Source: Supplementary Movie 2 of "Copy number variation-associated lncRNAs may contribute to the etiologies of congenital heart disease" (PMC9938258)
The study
The authors look for long noncoding RNAs (lncRNAs) lying in DNA regions deleted or duplicated in congenital heart disease. They test one, HSALNG0104472 (15q11.2), by reducing it with shRNA in human induced pluripotent stem cells (iPSCs) and differentiating these into cardiomyocytes in a dish.

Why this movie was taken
It is the control for a companion movie of knockdown cells. The cells come from the control group, which for the shRNA experiments carried a scrambled sequence; the text places the recording at day 18 of differentiation. It is a screen recording of a microscope's live preview: one panel inside the software window, apparently transmitted light, with no marker described. Brown and blue tones are not explained and should not be read as labels. The window prints a field of 622.18 x 466.55 µm. Real frame interval is not given; many frames are duplicates (about 496 distinct of 1982).

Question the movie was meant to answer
Do the control cells beat, and if so how often, how regularly, and in which parts of the field?

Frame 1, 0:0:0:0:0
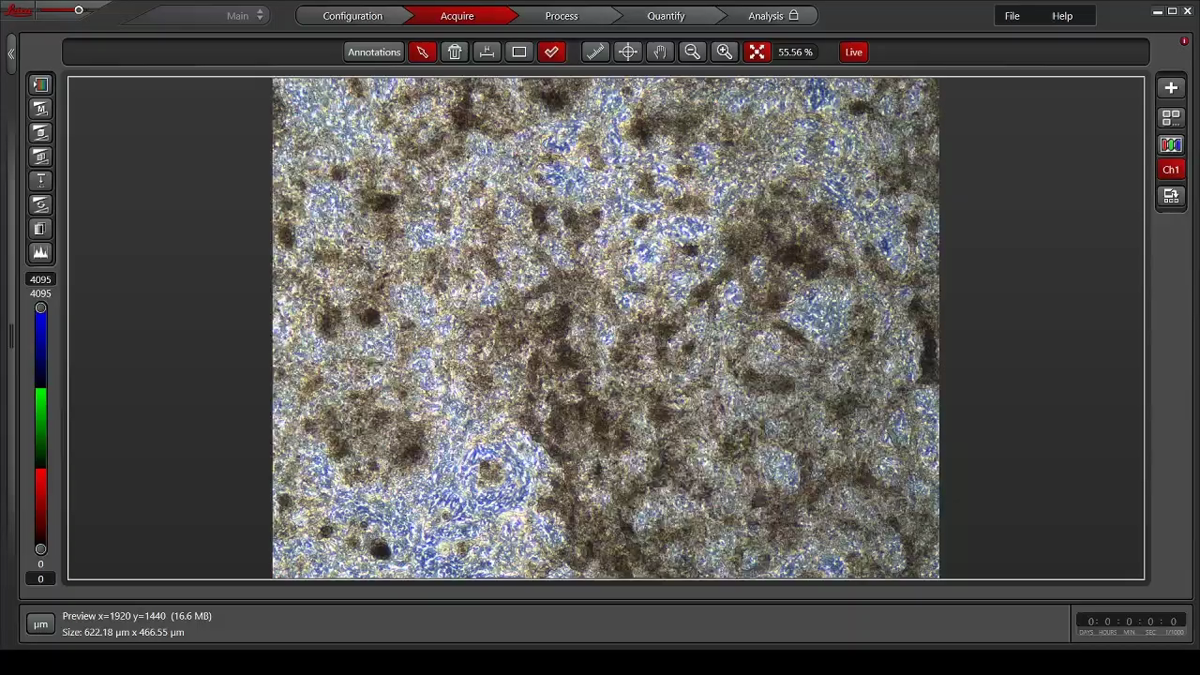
This is a human iPSC-derived cardiac culture at about day 18, the scrambled-sequence control in which HSALNG0104472 should remain at its normal level. In such cultures, immature cardiomyocytes usually beat without a nerve supply: pacemaker currents and calcium cycling through the sarcoplasmic reticulum bring the membrane to threshold, calcium enters through L-type channels and triggers release from ryanodine receptors, and myofibrils shorten until SERCA and the sodium-calcium exchanger clear the calcium. Gap junctions pass excitation between neighbours, while adhesion junctions transmit the pull, so connected cells can contract together and drag passive ones along.

Here the cells form a confluent but uneven tissue. Dense, light-blocking tracts, probably multilayered aggregates, run through the middle of the field for a few hundred micrometres, between thinner patches where fine texture is visible; in one, cells or matrix seem to wrap around a small core. Small, dark round bodies may be dead or rounded cells. Without a marker, I cannot tell cardiomyocytes from stromal cells, nor resolve sarcomeres.

One frame cannot show whether the tissue is relaxed or contracted. Beating would appear as repeated displacement that returns to its starting position; comparing regions would show whether it is shared, although tethered motion alone does not prove local excitation.

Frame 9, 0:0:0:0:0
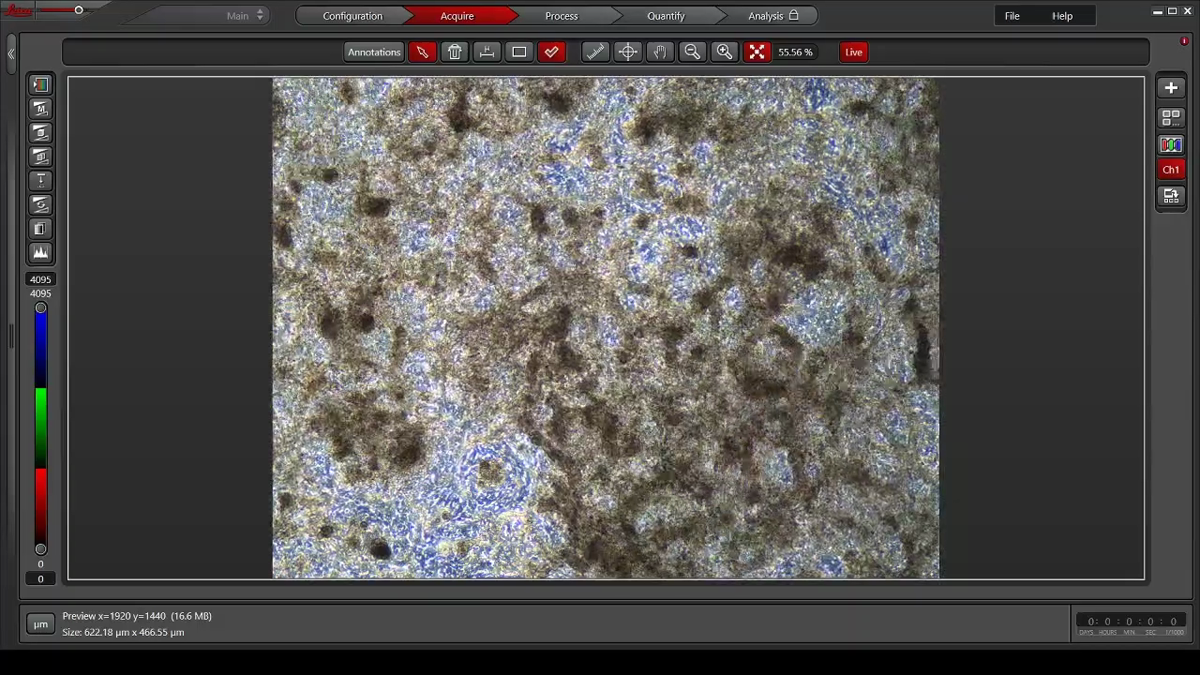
Part of the culture is now deforming, most likely one phase of a beat as myofibrils shorten or relax. The motion is directed but not toward one centre. Right of the central dense tract, a dark bar, an oval thin patch and a dark strand beside it swing roughly 5-7 µm toward the tract, and the elongated dark body at the far right edge moves about 6 µm inward. Dark bodies at upper left instead shift about 7 µm outward, away from the tract, while the tract itself becomes paler and patchier. The thin region with the wrapped core and a dark body near it stay almost still. That contrast argues against stage drift and suggests force generated within the tissue and passed through cell adhesions and matrix.

The change in tract density probably reflects cells spreading or moving through focus rather than loss of material. I cannot yet say whether this is contraction or relaxation, nor which moving parts are excited and which are pulled. The tissue has not returned to its starting shape, so rhythm remains unproven, and the stopped clock gives no rate.

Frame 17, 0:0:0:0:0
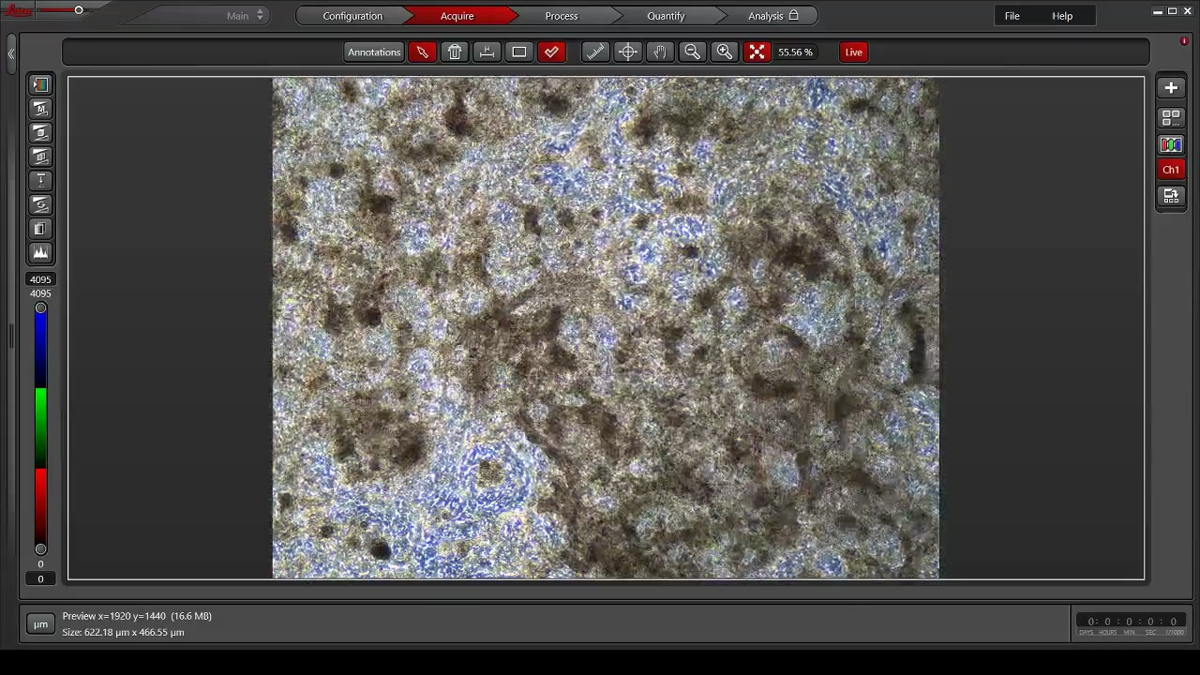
The tissue keeps moving without a rest, and its regions are at different stages of the movement. Dark bodies on the left move about 4 µm toward the central tract and the elongated dark body at the far right edge goes another 4 µm inward. The bar and oval patch just right of the tract, however, rebound roughly 6-8 µm away from it, while the tract's own texture shifts about 5 µm toward the left. Neighbouring tissue therefore moves in opposite directions, which one shared squeeze toward the tract cannot produce. Excitation may reach the regions at different times, or some cells may be shortening while stretched tissue next to them recoils.

The tract as a whole stays pale and patchy, with only its upper part beginning to gather, so I cannot name this contraction or relaxation from its density. Displacement builds steadily through the interval, so no diastolic pause is visible. Stage drift could not produce these opposed movements, and the wrapped core and the dark body near it again stay put; that patch is either not contractile or firmly anchored. The partial rebound on the right suggests beating, but rate and regularity cannot be judged.

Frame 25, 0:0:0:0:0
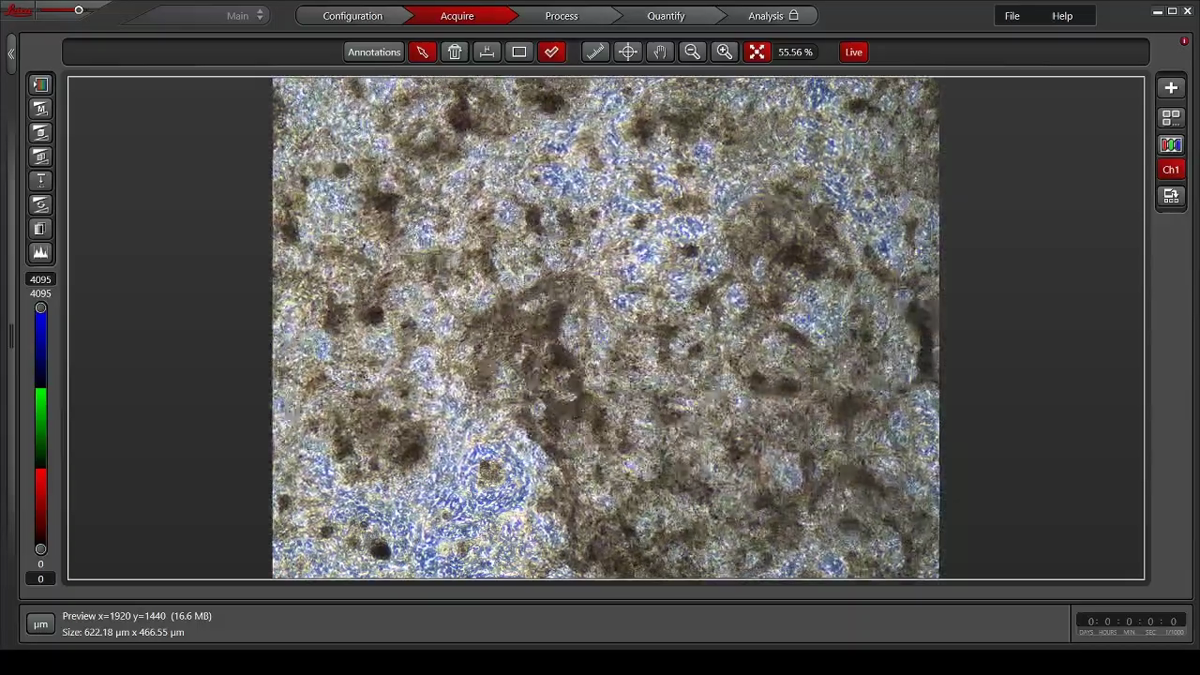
The right side of the tissue is now letting go while parts of the left are still travelling inward, so the regions are out of step rather than sharing one squeeze. The elongated dark body at the far right edge moves outward by roughly 7 µm, reversing its earlier inward shift, probably because myofibrils there have released and the stretched matrix recoils. A pull from contracting cells beyond the field could do the same. Just right of the tract the oval thin patch finishes its own outward swing.

The central tract meanwhile becomes darker and more continuous, probably as its cells bunch and thicken. At upper left, dark bodies move another 4 µm toward it, while one lower on the left side has begun to swing back. Because the tract gathers while the far right releases, tract density cannot mark contraction for the whole field.

The wrapped core and its neighbouring dark body remain nearly fixed, still favouring anchored or passive cells there. The right-hand reversal supports beating, but neither regularity nor rate can be read yet.

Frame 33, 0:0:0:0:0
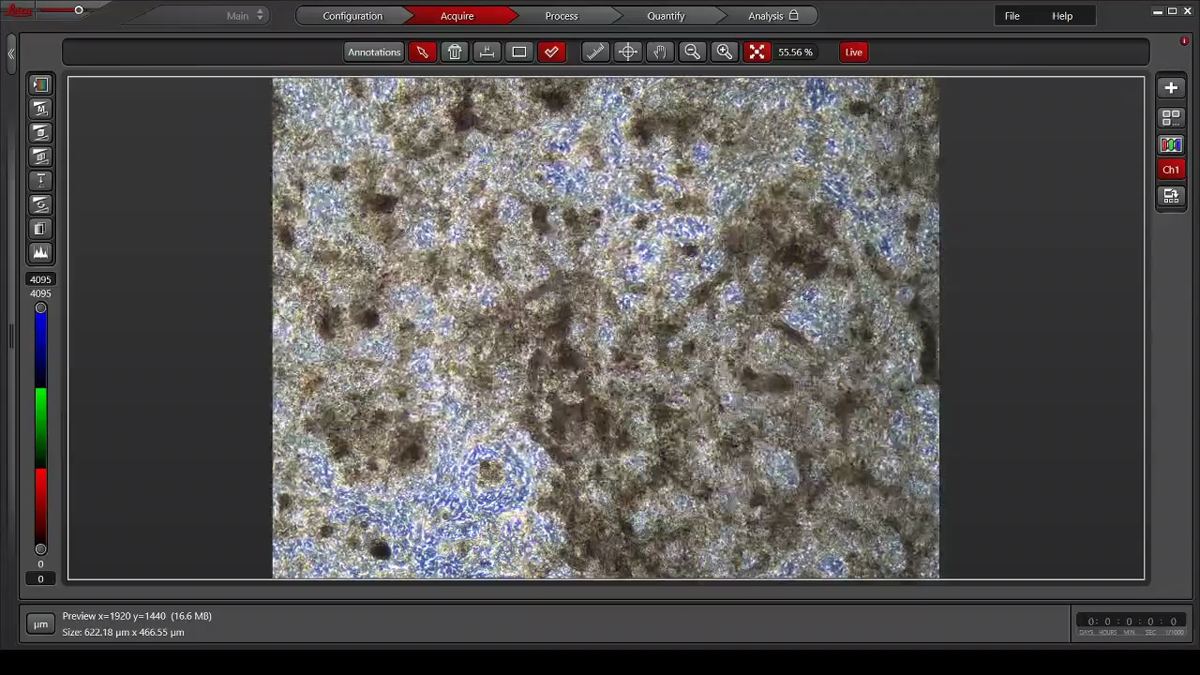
The tissue now returns close to its starting shape, completing its first visible cycle, which strengthens the case that these cells beat. On the left, the paired dark bodies move roughly 4-7 µm away from the central tract, most likely because the myofibrils pulling them have let go and the stretched matrix recoils. The elongated body at the far right edge completes its outward return with another 3 µm, and the tract is still dense.

The tissue just right of the tract is already on its next stroke: the dark bar and oval thin patch move about 4-5 µm toward the tract. Over this first cycle each region has moved out and back, but in succession rather than together, with the bar and oval patch nearest the tract about 10 movie frames ahead of the far right edge. Delayed excitation could explain this order; so could uneven tethering that pulls passive cells along as their neighbours release.

The wrapped core and its neighbouring dark body again hold still, which rules out stage drift. Motion runs through the whole cycle of about 32 movie frames with no clear pause. One cycle cannot show regularity, and without a running clock the rate stays unknown.

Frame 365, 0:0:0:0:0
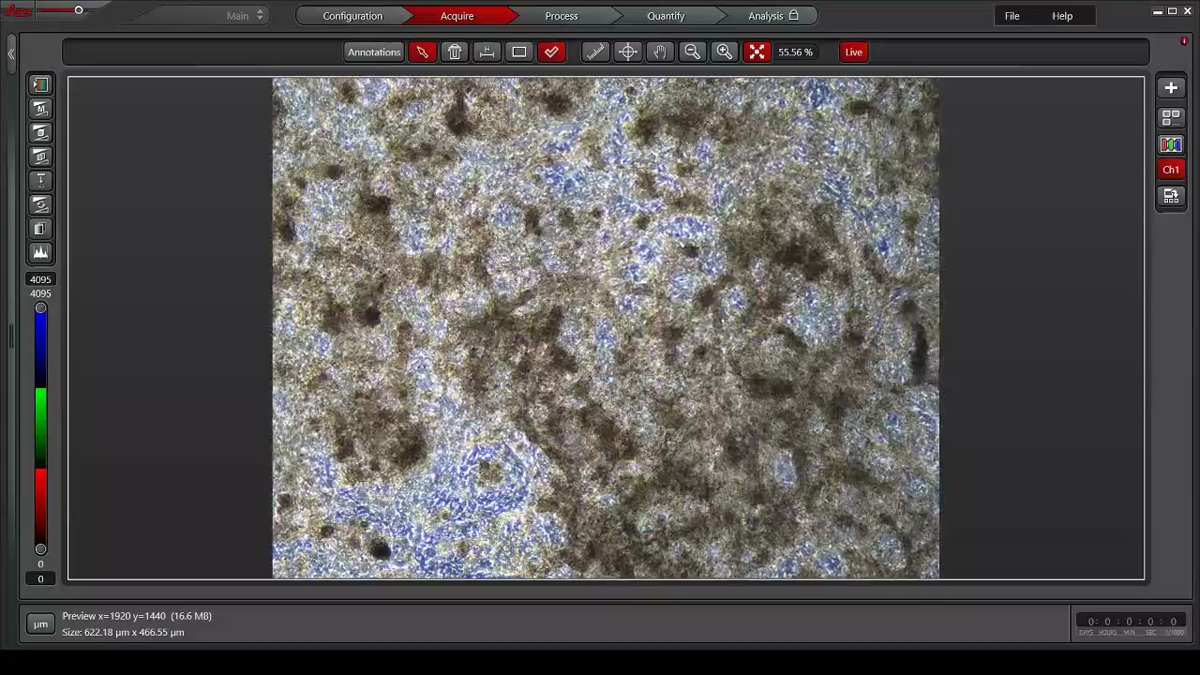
The culture is still beating, and its architecture looks unchanged after many cycles, so the cells probably remain well enough attached and supplied with energy to keep it going. Over one cycle the dark bar right of the central tract moves roughly 10 µm away from it, then returns by about the same distance, with the quickest part of its travel directed toward the tract, and the tissue nearly regains its starting shape. A quick stroke toward the tract would fit calcium-triggered shortening, with SERCA and the sodium-calcium exchanger clearing calcium during the slower swing back, but passive pulling could give the same asymmetry.

The movement passes across the sheet as a wave. The swing toward the right peaks first in tissue left of the tract, then in the tract, then in tissue to its right, covering about 275 µm in 24 movie frames. Tissue merely tugged from one place would tend to move together or in opposition, so this sequence suggests that cells shorten in turn. The wrapped core again stays put.

The cycle lasts about 32 movie frames, with movement through all of it. Without the true interval that gives no rate.

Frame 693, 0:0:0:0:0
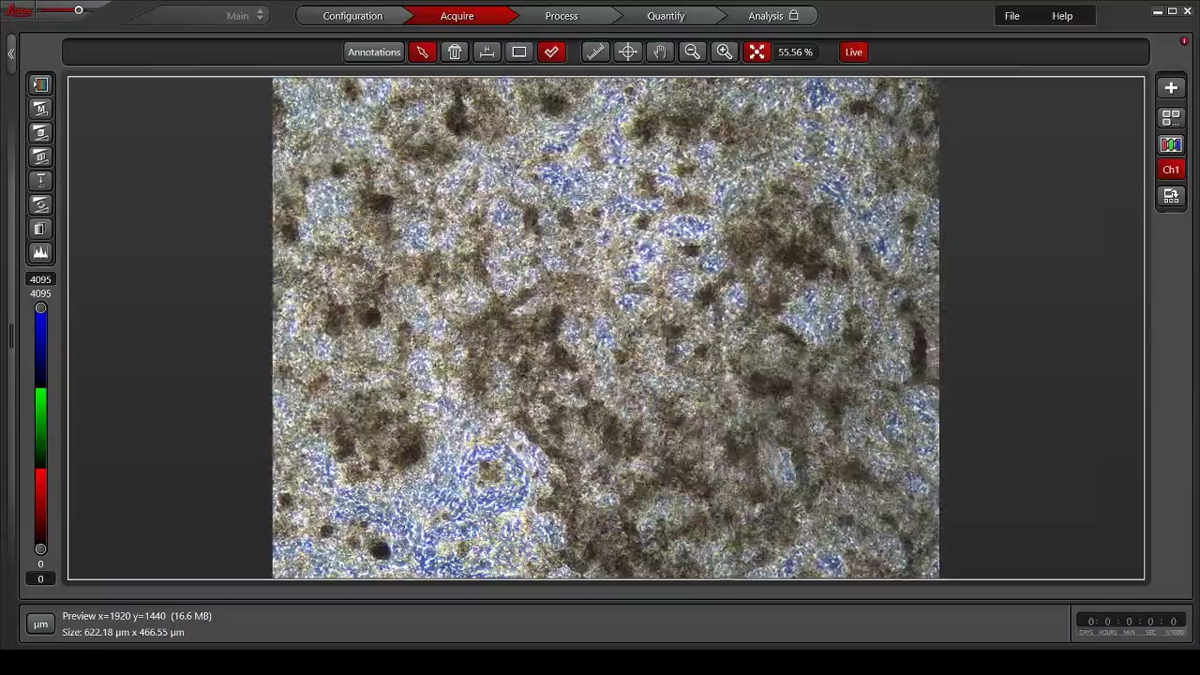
The control tissue keeps beating without visible fatigue or remodelling: after many cycles the dense tracts, thin patches and dark bodies keep the same arrangement, so calcium cycling and cell attachments are probably being sustained.

Within one cycle, the oval thin patch right of the central tract first drifts about 4 µm away from it, then swings roughly 7 µm toward it and starts back; the nearby bar makes the same excursion over about 12 µm. The tract does the reverse in density, first gathering and then becoming paler and patchier as the patch approaches. This looks like elastic out-and-back deformation, with linked cells and matrix restoring the shape after each pull. Local geometry and passive tethering probably set how far each part travels, so size of movement does not identify the most contractile cells.

The wave order repeats: tissue left of the tract peaks first, then the tract, then the tissue to its right, so successive regions probably shorten in turn. The wrapped core remains still. The cycle again spans about 32 movie frames, which modestly supports regular pacing, but a few coarsely sampled cycles cannot prove it.

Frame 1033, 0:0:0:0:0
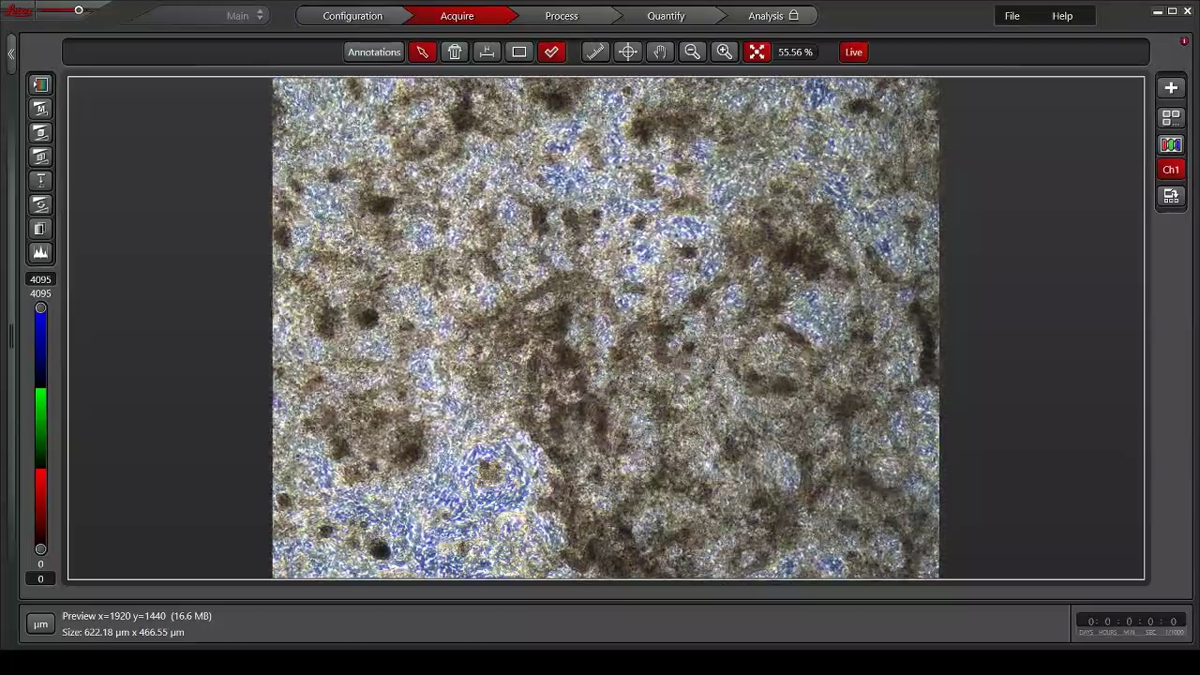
The control culture is still contracting in an orderly cycle, with its tracts, thin patches and attachments still in place after many beats, so excitability and energy supply are probably holding.

Over one cycle, the central tract first loosens into patches, then gathers into dense streaks. The bar to its right does roughly the reverse, standing out most sharply while the tract is patchy and fading as the tract condenses. These changes come with real sideways travel: the bar covers about 11 µm, the far-right body about 10 µm and a dark body on the left about 7 µm, so they are not only thickness or focus. Connected myofibrils may be shortening in one region while stretching the next, and excitation may reach the two at different times. The rightward swing peaks later and later from the tract to the far right, which favours a wave passing through them over a simple seesaw.

The wrapped core stays still. The tissue returns to nearly the same configuration after about 32 movie frames, another similar cycle that strengthens the case for steady pacing; beats per minute remain unknown.

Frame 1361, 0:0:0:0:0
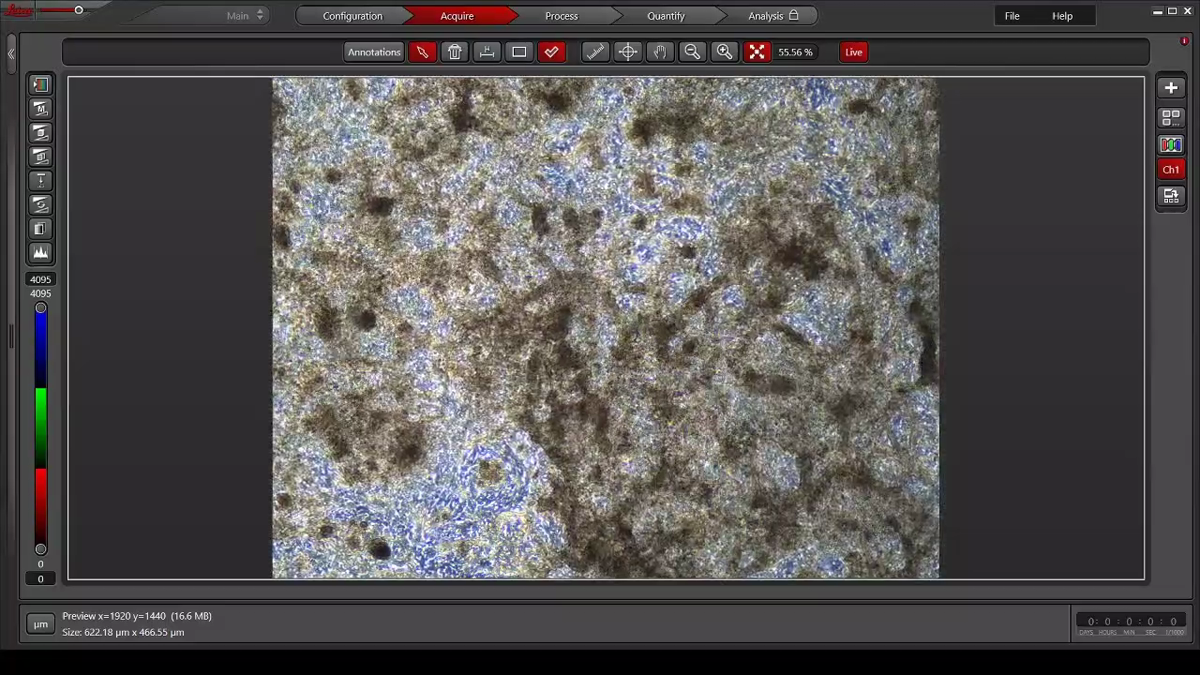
The control tissue keeps the same beat pattern many cycles later, with its tracts, thin patches and attachments intact, so pacing and contractile machinery are being sustained. The central tract breaks into pale patches as the bar to its right darkens, then regathers as the bar fades. The loosening is gradual and the regathering quicker, so gathering may be the active shortening and loosening the relaxation, though focus changes leave this tentative.

The two regions have kept the same relation over many beats, whereas independent pacemakers would probably have drifted apart, so they share one rhythm. They look opposed because they lie about half a wavelength apart: across the field the swing comes steadily later from left to right, crossing about 370 µm per beat. Passive stretch from one site would be expected to fade or stay in step, so cells along the way are probably active. In control iPSC-cardiomyocyte monolayers, excitation travels at about 9-11 cm/s (PMC7844414) and would cross this field in under 10 ms. Even at 3 beats per second this wave would be about 80 times slower. It could reflect very poor coupling, local pacemakers locked with a delay, or a calcium wave; nothing here reports which.

The wrapped core barely moves. Another cycle of about 32 movie frames supports regularity, but gives no absolute rate.

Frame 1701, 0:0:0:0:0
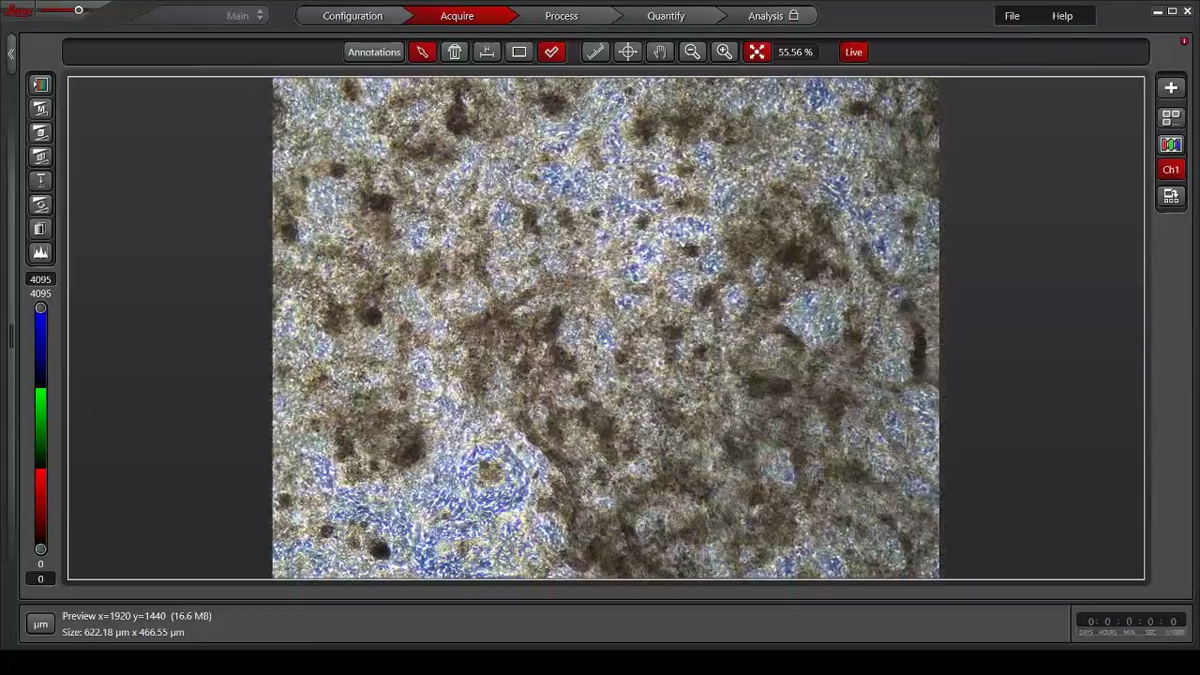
The control culture is still beating in the same pattern, and its tracts, thin patches and dark bodies keep their arrangement after many more cycles. The pacing, calcium cycling and attachments that support the beat are therefore probably still intact.

In this cycle the central tract gathers into dense streaks while the bar to its right fades to a paler loop. The tract then breaks up as the bar darkens again and travels about 13 µm toward it. The swing again runs through the sheet in order, from tissue left of the tract to the tract and on to the right, so one rhythm is being passed along with a delay rather than shared at one instant. Gathering and loosening each occupy roughly 12 movie frames here; with only about eight distinct images in a cycle, that is too few to separate calcium-triggered shortening from slower relaxation with confidence.

The patch around the wrapped core hardly moves, so it is probably passive or firmly anchored. The tissue regains its shape after roughly 32 movie frames, another similar cycle that supports steady rhythm but gives no absolute rate.

